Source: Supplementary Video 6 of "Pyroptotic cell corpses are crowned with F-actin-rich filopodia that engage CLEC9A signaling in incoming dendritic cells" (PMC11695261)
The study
The authors film cultured macrophages, and other cells, in which inflammasomes are activated to trigger pyroptosis, a lytic form of cell death. They ask what happens to cell structure, and to actin in particular, and test the role of the pore-forming protein Gasdermin-D (GSDMD).

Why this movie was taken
It is the wild-type half of a pair; the companion movie shows Gsdmd-deficient cells. The cells are primary mouse bone marrow-derived macrophages primed with LPS for 3 h. Nigericin (5 µM, activates the NLRP3 inflammasome) was added together with both dyes, and imaging began immediately. Cyan: Fluo-4, a calcium reporter dye, brighter when calcium rises. Magenta: SiR-actin, a dye for filamentous actin. Single panel, spinning disk confocal Z-stacks, one per minute; the methods say images are shown as maximum projections unless stated otherwise. The printed clock runs from 0 to 44 min. Scale bar 10 µm.

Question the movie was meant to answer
After nigericin, do the calcium and F-actin signals change in individual wild-type macrophages, and if so, when, where, and how do the two relate in time?

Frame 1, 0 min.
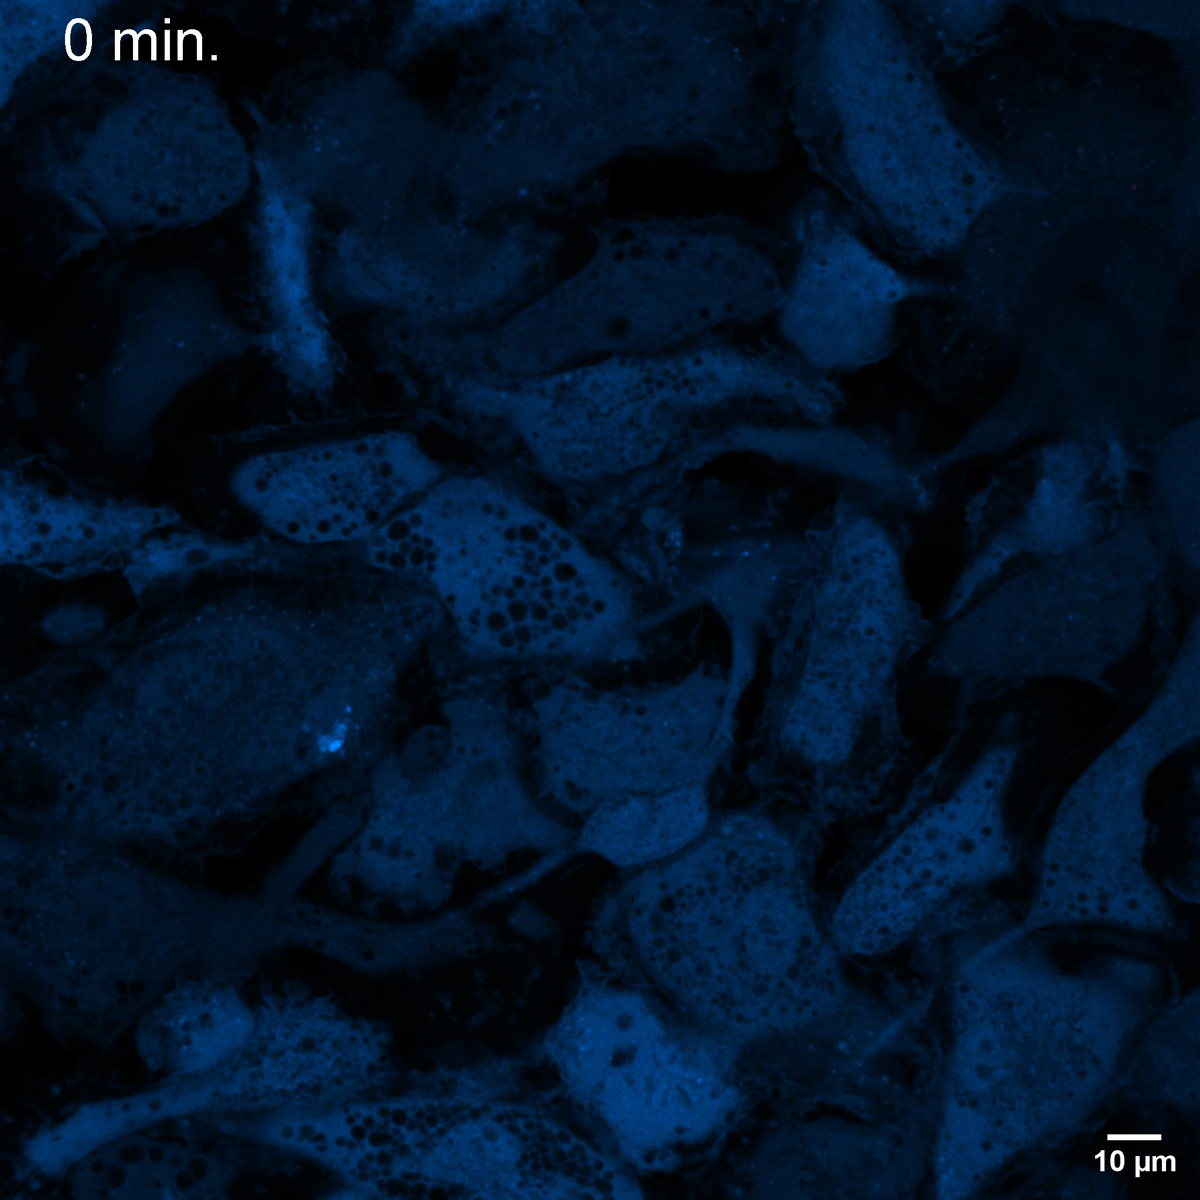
These are LPS-primed bone marrow macrophages, which have been pushed to make more NLRP3 and pro-IL-1β but are not yet committed to die. Their spread bodies, tapering processes and fringed edges depend on cortical actin, while pumps normally hold cytosolic calcium near 100 nM, far below the level outside. Nigericin exchanges potassium for protons across membranes. From other work, the resulting potassium loss activates NLRP3, which recruits ASC and caspase-1; caspase-1 then cleaves GSDMD, whose N-terminal fragments form plasma membrane pores that can admit calcium. The movie asks whether and when calcium rises in each cell, and what F-actin does around that time.

At this moment the macrophages look intact and near rest: Fluo-4 is dim and diffuse through the cytoplasm, with no cell flaring and no ballooning. Modest differences between cells may reflect dye loading or thickness as much as calcium. Many cells hold round compartments that exclude the dye, probably endocytic vacuoles, though lipid droplets are possible; being present already, they cannot be credited confidently to nigericin. One cell's small bright cluster is probably dye trapped in organelles. SiR-actin is essentially undetectable, most likely because the dye has only just been added, so early gains in its signal could partly reflect uptake.

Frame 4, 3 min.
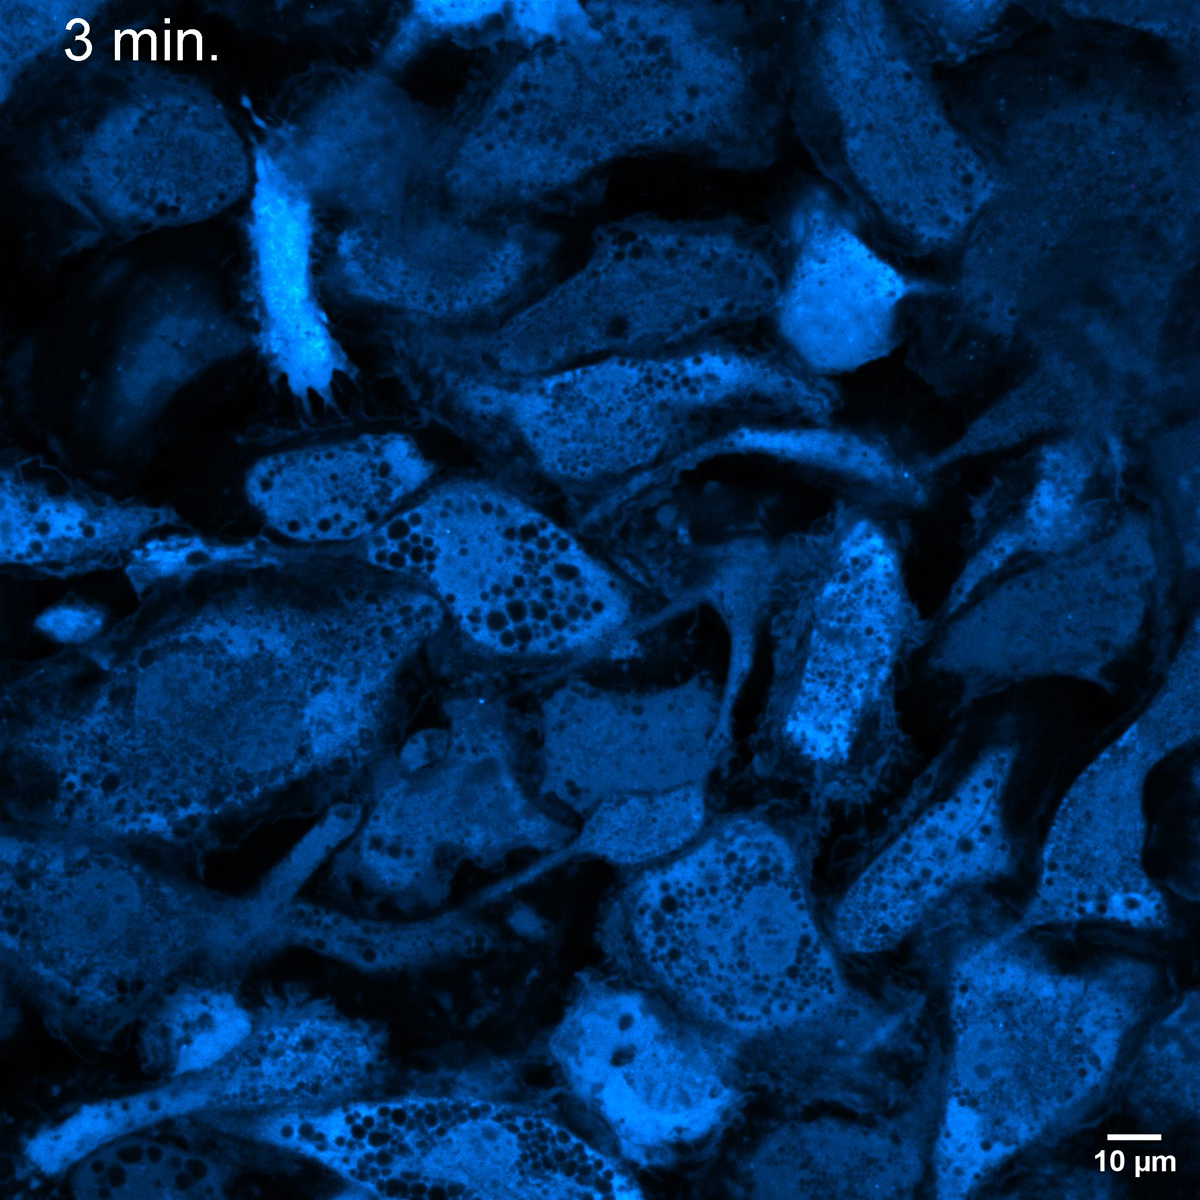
The macrophages are probably still loading Fluo-4 rather than dying. Nearly every cell brightens steadily from minute to minute, as expected if esterases are trapping dye added only at time zero (assuming the usual AM ester form). A modest calcium rise could contribute, for instance from nigericin disturbing ion gradients, but this single-wavelength signal cannot separate the two. Gasdermin-D pores are an unlikely cause this early, since NLRP3 activation and caspase-1 cleavage normally take longer.

A narrow, spiky-edged cell gains most, and a few compact neighbours also outpace the flat ones. They may be thicker, load faster or hold more calcium, but they climb gradually, without an abrupt flare, and keep their shape. Vacuoles stand out more sharply as the cytosol around them brightens. The bright cluster has faded, so dye stably trapped in organelles now looks less likely. SiR-actin remains essentially undetectable, leaving F-actin unreadable.

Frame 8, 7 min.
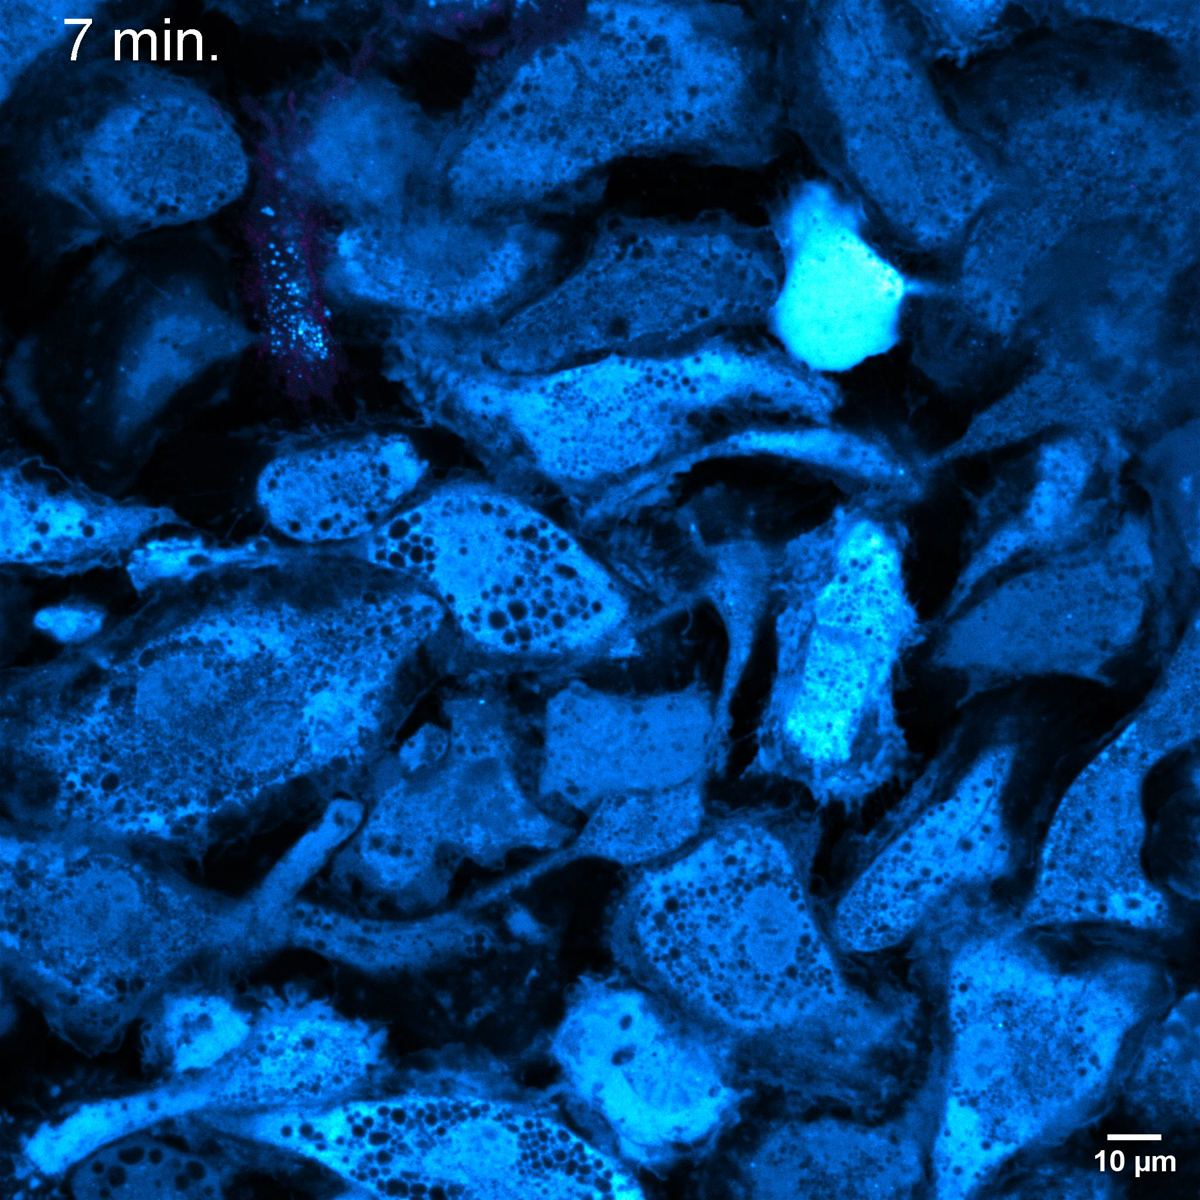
The narrow, spiky-edged macrophage has probably lost its plasma membrane barrier. Its Fluo-4 brightens until about 5 min as puncta emerge, then the diffuse signal drops at 6 min and is nearly gone by 7 min. Calcium extrusion alone would not explain a signal below that of resting neighbours, so the small dye has most likely leaked out, while the remaining puncta suggest dye held inside organelles. Faint SiR-actin appears across the cell's footprint as Fluo-4 disappears. It could reflect easier dye entry as much as new F-actin. A cell at the field's edge shows a similar exchange.

This is earlier than I expected, so the narrow cell's early brightening may have included calcium entry. Gasdermin-D pores could pass both calcium and dye, but pre-existing damage remains possible.

A compact macrophage brightens far faster than its neighbours while keeping its shape and its dye, probably a real calcium rise. Most others still climb gradually.

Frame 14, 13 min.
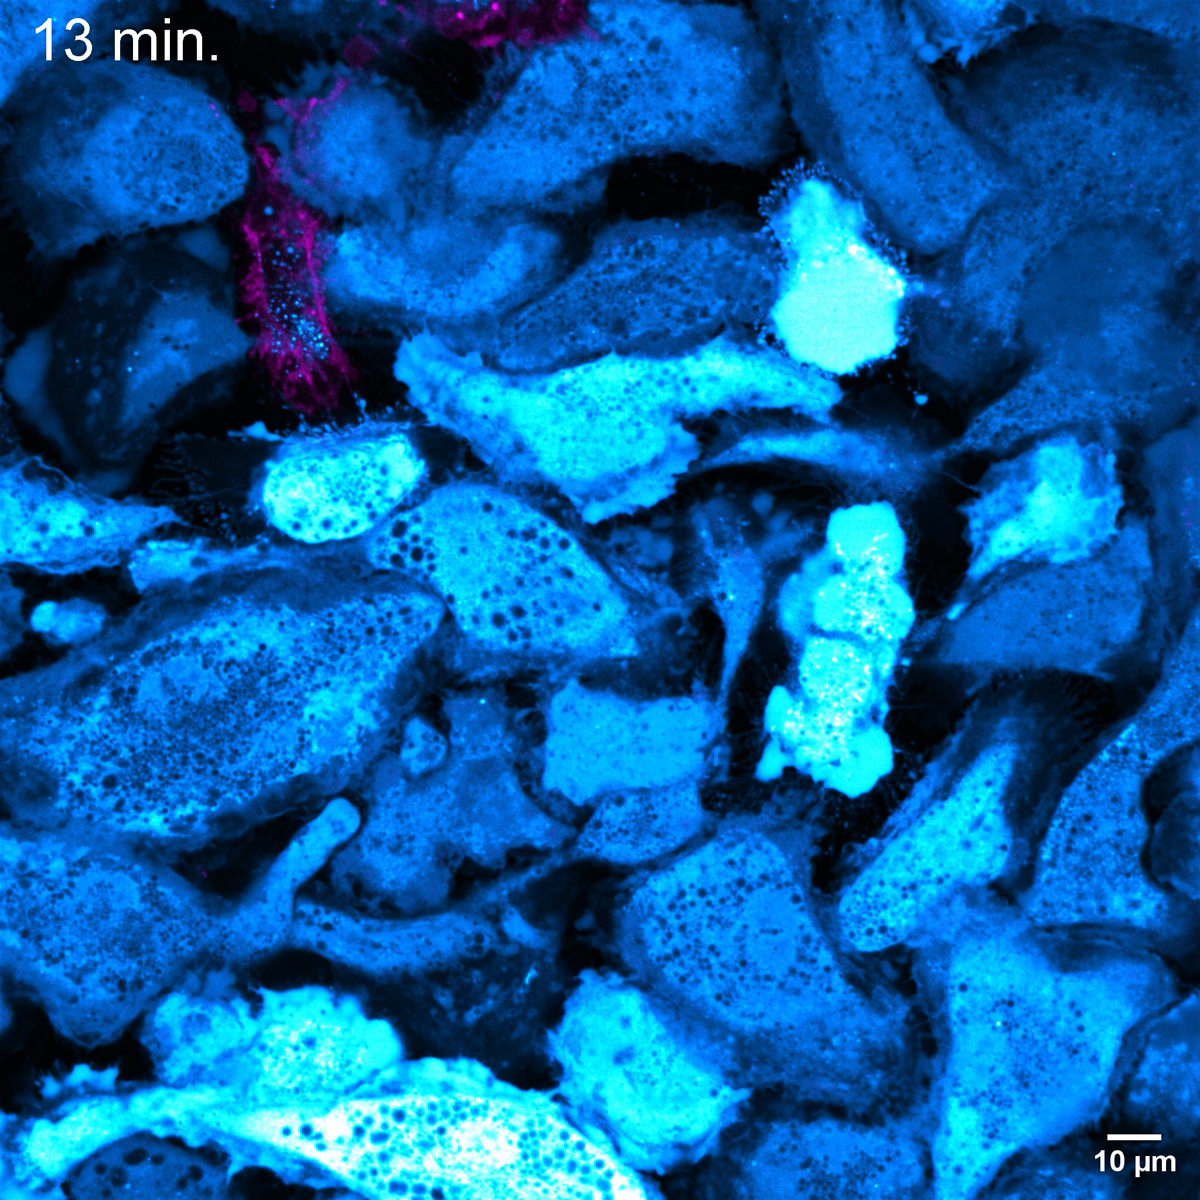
Macrophages are entering the calcium-high phase one at a time, as expected if each reaches its own NLRP3 threshold. The elongated vacuolated cell brightens sharply at 9-10 min while its ruffled margin fills or retracts and its body becomes lobed, probably because the cortex is detaching from the membrane. Bright puncta then appear, as they did in the narrow cell before it leaked. The oval vacuolated cell and a small ruffled cell jump only at 13 min. The compact cell stays bright for over six minutes, and at 10-11 min it sprouts a fringe of short, knobbed spikes, about 2-4 µm long, around a body that has not shrunk. They are probably filopodia-like protrusions growing outward, though small blebs are possible. Calcium entry can therefore long precede dye loss; limited pore opening or membrane repair might explain the delay.

The narrow dead cell has gained SiR-actin steadily, along its borders and processes, so F-actin probably still outlines its footprint. Intact neighbours remain nearly unlabelled although they must contain F-actin, so the gain probably reflects dye access at least partly. In the brightest cells Fluo-4 masks SiR-actin, so their bodies cannot be called unlabelled; a first trace is readable in the compact cell's fringe at 13 min.

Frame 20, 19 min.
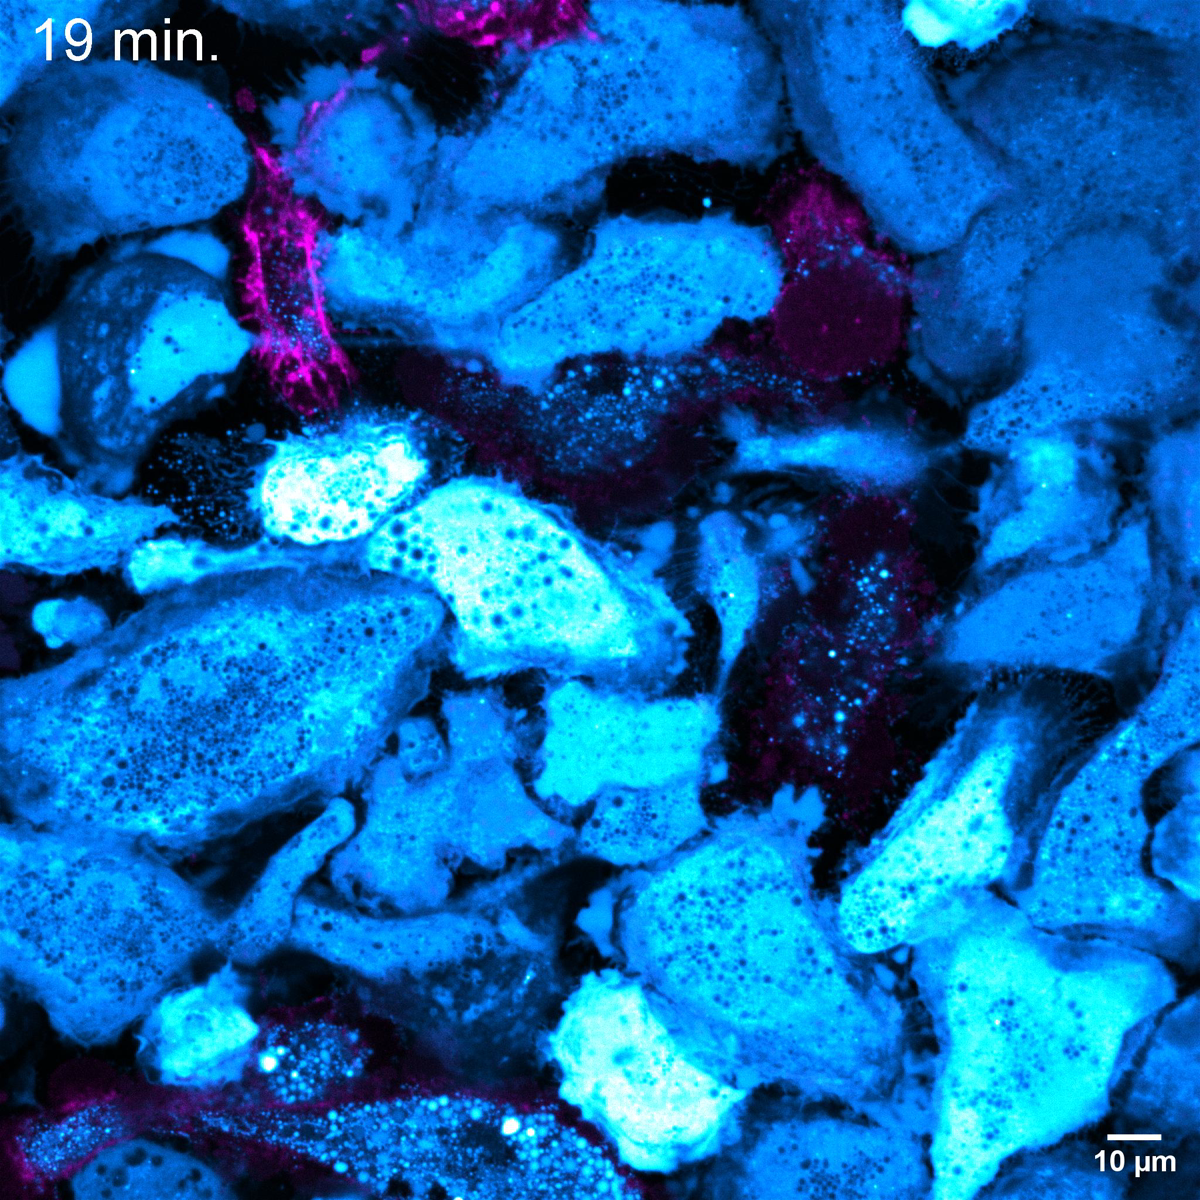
Several calcium-high macrophages now lose their membrane barrier, at different speeds. The lobed cell puts out fine spikes, up to about 5 µm long, at 14 min and loses its diffuse Fluo-4 within the next minute; the ruffled central cell empties over about two minutes, while the compact cell fades over four. Gradual leakage fits passage through a limited number of pores, whereas sudden emptying suggests many more pores or outright rupture, perhaps NINJ1-driven. Puncta remaining in several emptied cells support dye held in organelles.

A calcium rise is not always a one-way step. The small ruffled cell falls back at 14 min, spikes again at 17 and falls at 18 without losing its dye, and two other intact cells pulse as well. In other work gasdermin pores open and close, giving transient local calcium flares (PMC8748731), but release from stores could also do this. The polygonal cell climbs over several minutes instead.

SiR-actin is readable in the compact cell by 15 min, while much Fluo-4 remains, so label enters during the leak and then builds slowly; this still tracks permeability. The newly emptied cells are mostly faint, and the compact body labels almost evenly, without a sharp rim. Calcium-driven severing of cortical filaments could explain this, but so could incomplete labelling.

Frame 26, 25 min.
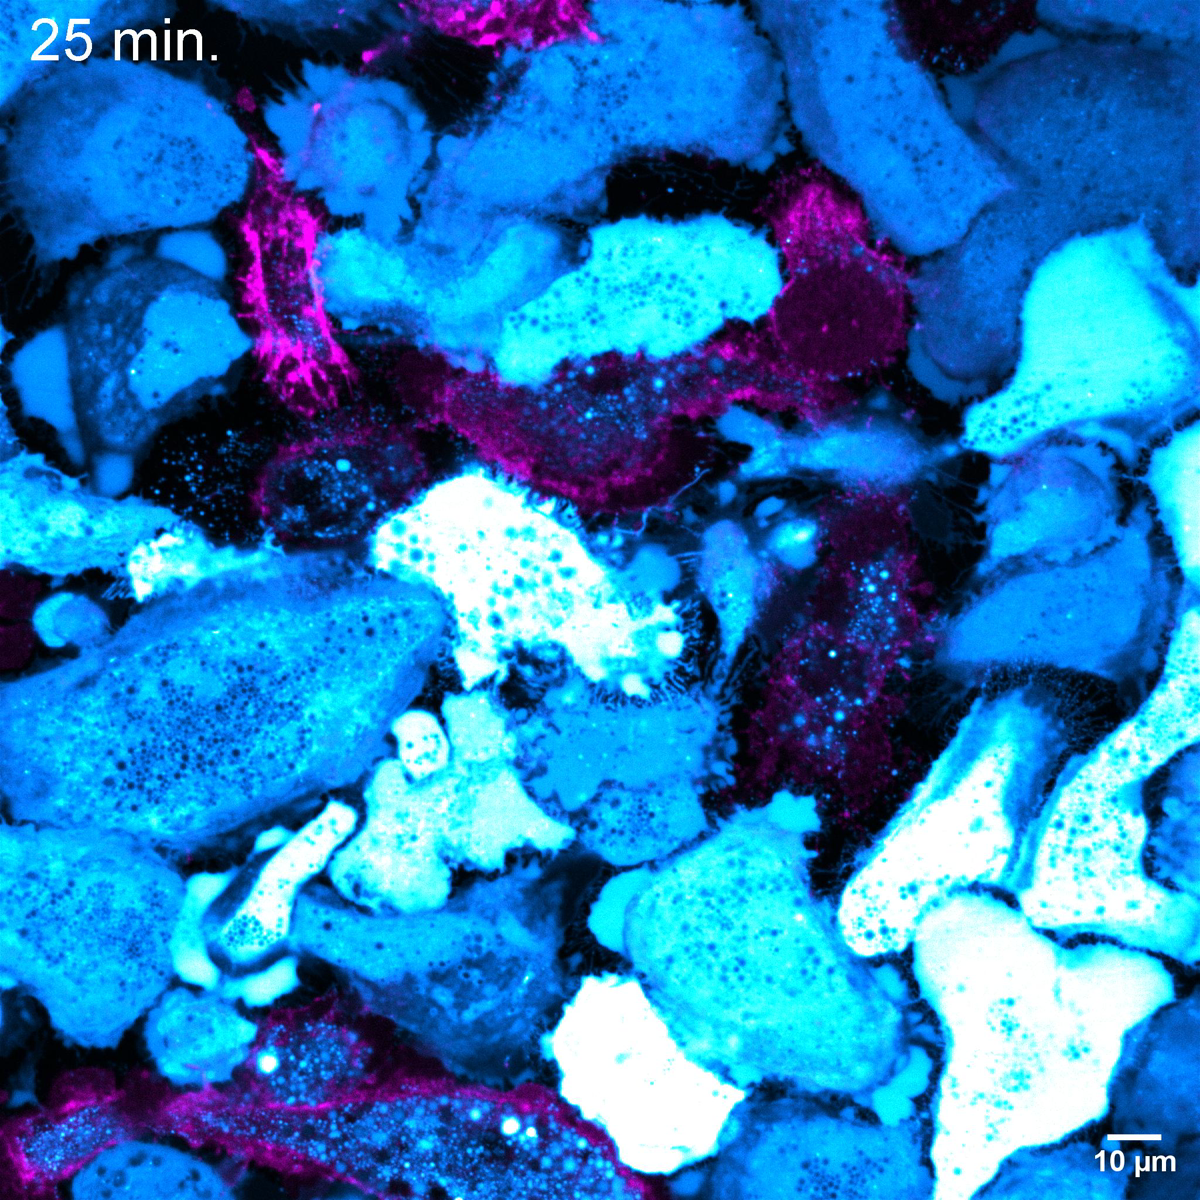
The oval macrophage completes calcium entry followed by membrane failure: its diffuse Fluo-4 collapses between 19 and 21 min, puncta remain, and faint SiR-actin then appears around its rim. A cell at the upper field edge makes the same exchange.

More macrophages enter the calcium-high phase, including the lobed cell at 23 min. The polygonal cell reaches near-maximal Fluo-4 by 22-23 min, and at 24 min it sprouts a dense fringe of fine spikes, about 2-4 µm long, into space that was dark a minute earlier, while its body area is almost unchanged. This fits outward growth of filopodia-like protrusions better than fibres left by retraction. Its body then becomes lobed by 25 min. It still holds its dye, so the edge change follows calcium entry but precedes gross leakage; calcium-driven actin remodelling could cause it, which nothing here tests.

Not every rise leads promptly to emptying. The rod-shaped cell brightens at 20 min, dims, then flares again, and two fringed cells dim without clear SiR-actin gain, possibly through calcium extrusion, membrane repair or slow leakage.

SiR-actin keeps strengthening along the borders of already emptied cells, so their earlier faintness probably reflected incomplete labelling more than complete F-actin loss.

